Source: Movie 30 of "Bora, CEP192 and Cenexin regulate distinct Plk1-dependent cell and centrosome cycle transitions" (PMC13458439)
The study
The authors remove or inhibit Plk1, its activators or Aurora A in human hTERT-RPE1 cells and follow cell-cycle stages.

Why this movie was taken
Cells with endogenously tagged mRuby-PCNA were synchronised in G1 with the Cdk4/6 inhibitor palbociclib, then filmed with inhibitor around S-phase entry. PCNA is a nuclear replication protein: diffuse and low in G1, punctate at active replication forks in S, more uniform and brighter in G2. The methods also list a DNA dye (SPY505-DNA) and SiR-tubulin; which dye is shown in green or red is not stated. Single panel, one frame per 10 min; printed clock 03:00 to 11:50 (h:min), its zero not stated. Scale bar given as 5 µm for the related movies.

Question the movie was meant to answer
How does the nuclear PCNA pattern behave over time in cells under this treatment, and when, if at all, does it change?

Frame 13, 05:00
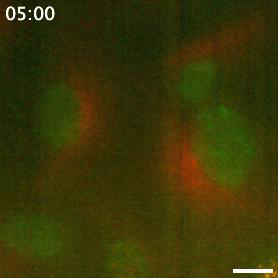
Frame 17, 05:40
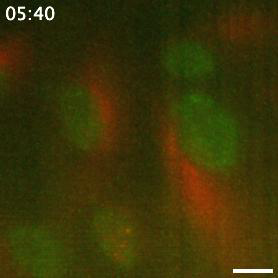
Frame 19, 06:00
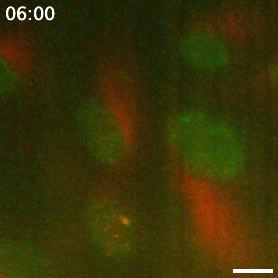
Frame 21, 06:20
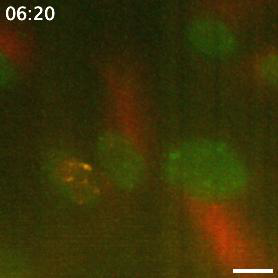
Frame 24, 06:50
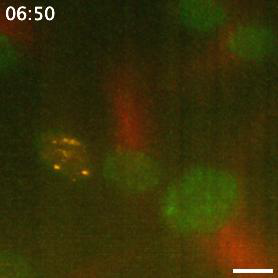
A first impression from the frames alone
PCNA-rich cells show no visible tubulin array and weak DNA dye; dye-bright, array-bearing cells are mostly PCNA-poor. Seen: the granular nucleus is fully in view for over six hours (from about 05:10), yet no tubulin patch clearly belongs to it. The left-edge S-phase nucleus and the PCNA-bearing nucleus entering from below at 11:00 also lack one. The large cell has the strongest DNA-type signal, one of the strongest arrays and almost no PCNA. Exceptions: the central cell has an array and enters S; the lower-left nucleus has neither a clear array nor early PCNA. Known: S/G2 cells hold more DNA than G1 cells and keep a centrosomal array, so the association runs opposite to expectation. Inference: cells may differ in retaining both live dyes. DNA-binding and taxane-based dyes can perturb cycling, so dye-rich cells might be held in G1; alternatively arrays of S/G2 cells lie out of the focal plane. Either way, the visible stage mix may partly follow labelling rather than the inhibitor.

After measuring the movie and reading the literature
Cells poor in one live dye lack both
In one movie where the colours are separate, about eight cells poor or rich in a live DNA dye were likewise poor or rich in a live microtubule dye, so a missing microtubule signal around some replicating cells may reflect uneven dye loading; the cause was not tested.

What could not be tested comes first: there is no efflux inhibitor, dye-free arm, raw z-stack or fixed stain here, so the mechanism is inference.

Movie 30 is the Aurora A inhibitor condition. The reader saw PCNA-rich cells without microtubule patches and with weak DNA dye. For the main cell this holds: its array score is 10-17 when clear of neighbours, against 32-56 in the central and upper cells, and its estimated DNA dye falls from about 14 to near zero, against 20-33 in those cells. The array was missing already when foci appeared. PCNA is displayed as orange, adding to both colours, so the dye figure is approximate. As a rule it is loose. Of 8 cells with an S or S-to-G2 pattern in four movies, 5 lacked a visible array and 3 had one. The lower-left cell of Movie 30 has dye but no array.

The best test is Movie 33 (Cep192 depletion), where the three signals have separate colours. DNA dye and tubulin dye rise together (Spearman 0.93 over 17 track fragments; 0.94 over 11 groups). Several groups are probably the same nucleus, leaving about 8 cells and a hand-ranked value near 0.98. PCNA follows neither. This fits unequal uptake or efflux of both dyes. It is one movie; Movies 29 and 31 gave no significant link, and in Movie 31 PCNA and array score correlated positively. Out-of-focus arrays remain a real rival. Loss of microtubules in S phase is unlikely, since Movie 7's S-phase cell carries a bright array.

The idea that dyes hold cells in G1 is weak. The dye-poor cell showed foci first in 2 of 2 pairs, but 2 dye-rich cells enter S, 1 divides, and one dye-poor nucleus shows no S pattern while in view. The paper's own comparison uses about 200 cells per arm for the inhibitors, and unequal loading would not by itself make that difference.

Nearest known is PMC5962532, where verapamil was used to even out live DNA staining in U2OS and the dye perturbed RPE1 cycling. What is new is only co-variation of these two dyes in about 8 RPE1 cells. The paper's Fig. 5 and passages read show no dye signal; Fig. 3 was not opened. Practical lesson: do not read missing SiR-tubulin or weak SPY505 as biology in these movies.

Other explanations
1. Arrays out of focus or in another plane: about 20% as main cause. For: array patches are blurred; z-slices were taken at 1 micron, displayed plane or projection not found. Against: PCNA foci of the array-less nuclei are sharp, and DNA dye is low in those same nuclei in Movie 33.
2. True loss of the array in S/G2: under 5%. Against: 3 of 8 S-pattern cells have an array; Movie 7 ring is 33-42 above background in frames 1-13, Movie 33 cell A and Movie 30 central cell keep theirs.
3. Dyes hold dye-rich cells in G1: about 8% as a contributor. For: the dye-poor cell showed foci first in 2 of 2 comparable pairs (Movie 30, 05:20 vs 10:50; Movie 33, about 06:20 vs 09:20), with visible foci onset, not an independent S-entry assay. Against: 2 dye-rich cells enter S (one per movie), 1 dye-rich cell divides at 07:30-08:40 in Movie 33, and dye-poor nucleus F shows no S pattern before leaving view.
4. S phase itself lowers dye retention: about 10% as a contributor. For: D falls in the granular cell, and Gcorr 8.7 to 4.4 in Movie 33 cell C (partly back to 6-7). Against: cell A does not fall, and Movie 33 cell C was array-less before its PCNA rose (ring 6 at frames 12-18).
5. Display mixing makes PCNA-bright cells look dye-poor: contributes in Movies 29-31, not in Movie 33. These overlap and need not sum to 100%.

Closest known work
Nearest opened: PMC5962532. SiR-Hoechst induces DNA-damage responses and G2 arrest in RPE1 and U2OS; verapamil was given to U2OS to block efflux and make DNA staining homogeneous, not to RPE1. Same: uneven live DNA staining from efflux, and dye effects on cycling, are already known. Differs: other dye, G2, no paired tubulin dye.
PMC10509460 (opened): SiR-DNA causes chromosome bridges; verapamil for U2OS and DLD-1, not RPE-1.
PMC3405118 (opened in passages): single-cell ABC efflux correlates with cell-cycle phase in MCF-7.
PMC5113006 (not opened; abstract): single-cell variation in ABCG2-dependent Hoechst staining. PMC4600740 (not opened; abstract): introduces SiR-Hoechst.
What is left as new: only that SPY505-DNA and SiR-tubulin signals covary per cell in about 8 RPE1 cells of one movie; not found in the searches run, which were limited.

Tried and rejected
A check, shared-colour movies: Movie 29 green vs ring rho -0.31 (p 0.32), approximate D vs ring -0.40 (p 0.20); Movie 31 green vs ring 0.44 (p 0.15), D vs ring 0.09 (p 0.78), PCNA-red vs ring +0.64 (p 0.03), the opposite sign to the finding, with a bright probably mitotic cell included. These go against or fail to support the reading; shared colours and incomplete tracks limit them. Movie 32: PCNA vs DNA dye -0.58 (p 0.002), DNA dye vs ring 0.48 (p 0.01), PCNA vs ring -0.49 (p 0.009), over 27 fragments that are not independent cells, with blue clipped to 1-4 units; agrees in sign but not counted. Movie 7: segmentation failed or merged in frames 16-25; only frames 1-13 and 28 used. DNA content from dye brightness rejected because retention is unequal. Eleven-cell grouping in Movie 33 rejected as a cell count; about 8 cells.

